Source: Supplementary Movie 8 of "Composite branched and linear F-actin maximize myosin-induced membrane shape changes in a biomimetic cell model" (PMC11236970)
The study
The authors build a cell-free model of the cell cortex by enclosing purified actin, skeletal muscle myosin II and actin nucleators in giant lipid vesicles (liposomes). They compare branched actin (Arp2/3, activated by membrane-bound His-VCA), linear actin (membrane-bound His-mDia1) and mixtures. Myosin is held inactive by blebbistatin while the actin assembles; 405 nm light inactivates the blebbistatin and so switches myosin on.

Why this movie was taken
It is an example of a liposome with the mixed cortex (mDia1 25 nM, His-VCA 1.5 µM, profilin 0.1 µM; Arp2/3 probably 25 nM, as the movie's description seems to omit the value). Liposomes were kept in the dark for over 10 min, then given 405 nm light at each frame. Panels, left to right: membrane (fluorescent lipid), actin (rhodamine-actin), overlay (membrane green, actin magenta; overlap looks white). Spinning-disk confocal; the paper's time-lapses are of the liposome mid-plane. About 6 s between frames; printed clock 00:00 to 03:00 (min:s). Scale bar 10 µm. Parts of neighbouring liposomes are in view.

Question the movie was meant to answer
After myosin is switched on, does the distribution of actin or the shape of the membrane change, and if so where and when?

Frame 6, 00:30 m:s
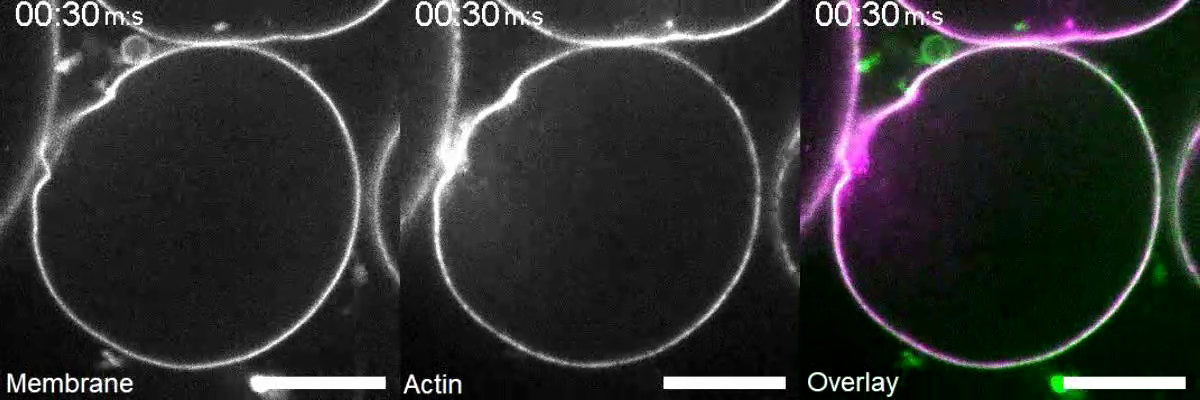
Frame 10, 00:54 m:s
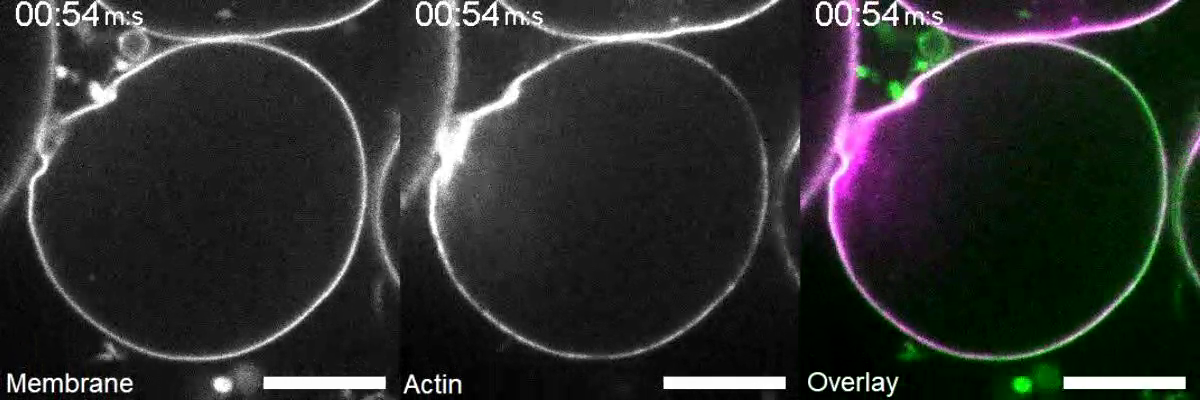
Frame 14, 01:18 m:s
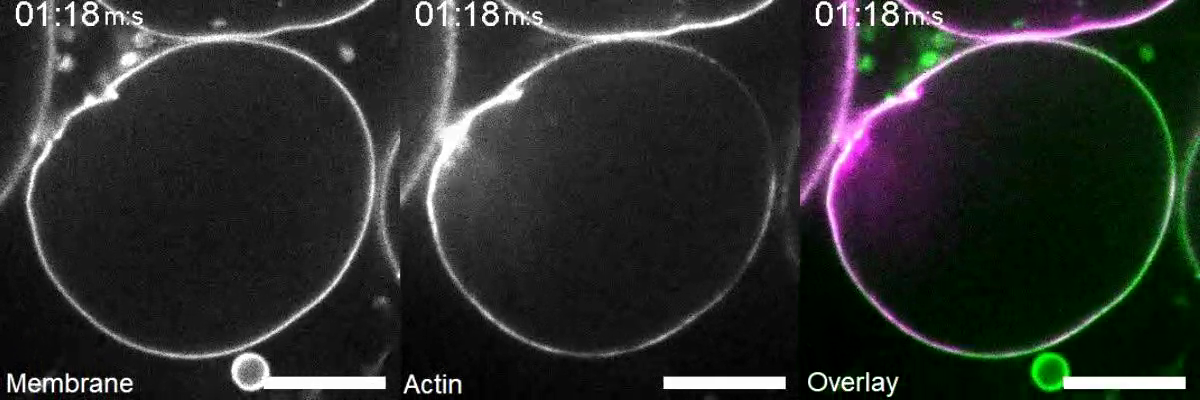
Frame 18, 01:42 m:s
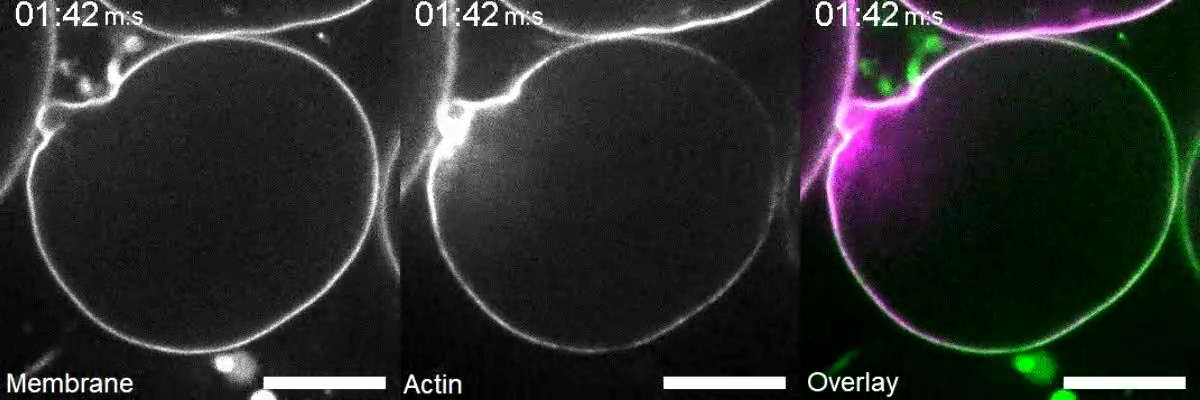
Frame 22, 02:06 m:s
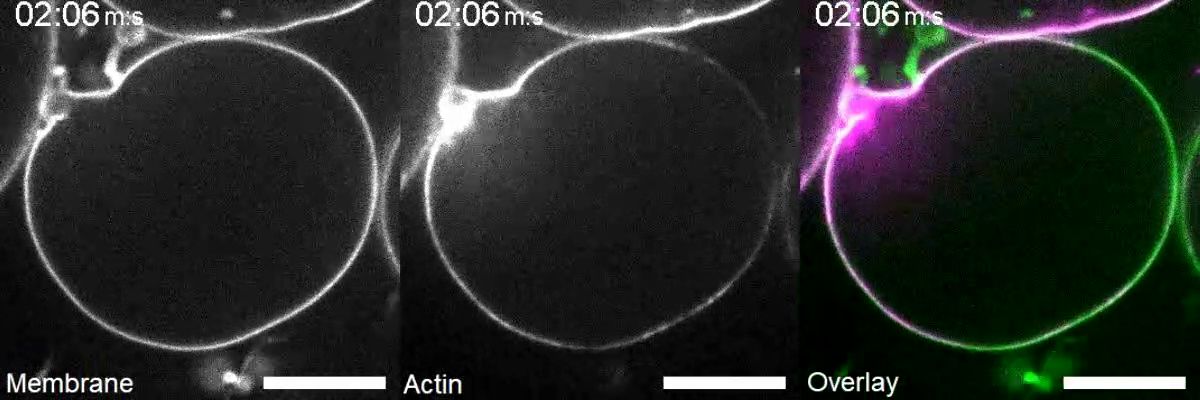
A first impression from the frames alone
Actin-filled membrane pocket closes and reopens in single-frame jumps while cortical flow continues. Seen: a small pocket is present at 01:00 and no longer resolved at 01:06. The inner membrane then runs almost continuously until 01:24. At 01:30 a 2-3 µm actin-filled lobe is back, and it rounds up by 01:42. Actin patches elsewhere keep moving steadily. Known: membrane-anchored networks can load slowly and release when links fail. Inference: the flank may behave as a stick-slip system, with tension building until an anchor or the contact with the neighbour yields, while adhesion holds the lobe tip. The abundant actin in the lobe argues against a classic actin-free bleb. A tilt through the focal plane is the main rival.

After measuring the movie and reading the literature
Contraction pocket may only slip through focus
In one artificial cell, a small actin-rich bulge at the contracting spot seems to vanish for about 24 seconds and return, but some of its glow remains outside the membrane in all four of those images, so it may have stayed open just outside the single imaged plane; no depth images exist to prove this.

The deciding test is missing: no z-stack of this flank exists, and glow from saturated actin was not modelled. What follows concerns one pocket in one liposome.

When myosin is switched on, actin gathers at the upper-left flank beside a neighbouring liposome, and the membrane folds inward. The first reader saw a pocket in this fold vanish at 01:06 and return at 01:30, and proposed stick-slip.

The images show this sequence: a pocket with a smeared inner wall at 00:48-01:00, a sharp and almost continuous wall at 01:06-01:24, and a growing lobe from 01:30. There is no evident duplicate or splice.

Closing is not a jump. The weakest part of the inner wall brightens over five intervals, from 108 to 192. Reopening is abrupt at 6 s sampling (182 to 105). Nor does all the lobe's signal vanish: in 4 of 4 'closed' frames actin about 0.66 µm outside the wall is 170-222, against 65-70 and 104-127 at two control flanks, and membrane haze shows the same excess.

Other measurements cut against a lobe that simply stayed put. Farther out, where the neighbour's wall interferes, the excess over the lower flank disappears. The outside actin area dips by up to about 23% after baseline correction, then jumps from 666 to 848 as the lobe returns. Whole-image focus is constant, so any focal change must be a local tilt or reshaping.

The likeliest explanation, at about 0.60, is a three-dimensional actin-rich fold whose sloping lip passes through the single optical section. It is inferred, not shown. The authors document out-of-plane deformation in another mixed-cortex liposome. Smooth in-plane narrowing and renewed bulging is a serious rival (0.28): in Movie 9 a similar pocket closes progressively and was not seen to reopen.

Stick-slip needs repeated loading and release. There is at most one abrupt event, none repeated in five other movies (mostly sampled frames), no distinct step in the noisy patch-flow estimate and no matching step in the right or bottom outline. Anchor failure, adhesion and tension were not measured.

The paper shows this liposome in Supplementary Figs 3 and 4; its snapshots skip 01:06-01:24. Figs 1, 3, 4 and 5 were not viewed. The nearest paper opened describes blebs from cortex detachment or rupture in actomyosin liposomes. What remains new is at most one abrupt opening of unknown cause. It is filed as a probable focal-plane effect of low interest, which a fast z-stack could overturn.

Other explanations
1) Smooth in-plane narrowing of the neck, then renewed bulging, without anchor failure. For: gradual closing, partial loss of outside signal, a lobe that grows in frames 16-19, one-way closure in Movie 9. Against: remaining excess signal at 8 px in 4 of 4 frames. About 0.28; it can coexist with the main explanation.
2) Stick-slip: tension loads until an anchor or the contact fails. For: abrupt opening and actin-area jump at 15->16; lobe tip stays by the neighbour. Against: at most 1 abrupt event, 0 repeats in 5 other movies; closing gradual; no distinct patch-flow step or matching step in the right and bottom outline. Anchor failure, adhesion and load were not measured. About 0.09.
3) Bleb by cortex detachment or rupture. For: actin-poor core in frames 18-20. Against: actin-rich rim and most of the lobe. About 0.03.

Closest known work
PMC12139798 (opened, passages; preprint), nearest: actomyosin liposomes bleb by cortex detachment or rupture depending on actin-membrane coupling. Same class of contraction-driven membrane deformation; differs in anchor/crosslinker and in describing bleb initiation rather than an actin-rich pocket that seems to close and reopen.
PMC11236970 (opened, source): same liposome; contraction and flow reported, pocket sequence not described in what was read.
PMC6301914 (opened, passages): anillin-anchored active vesicles show small membrane vertices about once every 20 s; similar intermittent cortex-driven shape change, no lobe.
PMC10043271 (opened, passages): same group; adhesion, tension and actin flow in spreading liposomes; no pocket.
PMC12931262 (listing only): stick-slip motion of vesicles driven by a magnetic particle; no actin.
Loiseau 2016, Sci Adv: seen only as a citation.
Left as new: at most one abrupt 6 s opening of an actin-rich lobe in one liposome, cause untested.

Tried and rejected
Duplicate or spliced frames: none evident. Whole-stage defocus: ring width constant, rejected as sole cause. Left neighbour's position and width as a focus gauge: too noisy because of debris. Minimum-cost membrane path: jumps between inner and outer walls, so its length and minimum were not used; profiles limited to frames 12-15, checked by eye in the plotted frames 12, 13 and 15. Profiles beyond 8 px: confounded by the neighbour's wall and not separating, reported above. Fixed-box saturation counts: fall from 944 in frame 9 to 547 in frame 14 and rise to 1024 in frame 16, which goes against an unchanged lobe, though the box clips the moving lobe. Radial outline steps at the flank: dominated by wall switching.

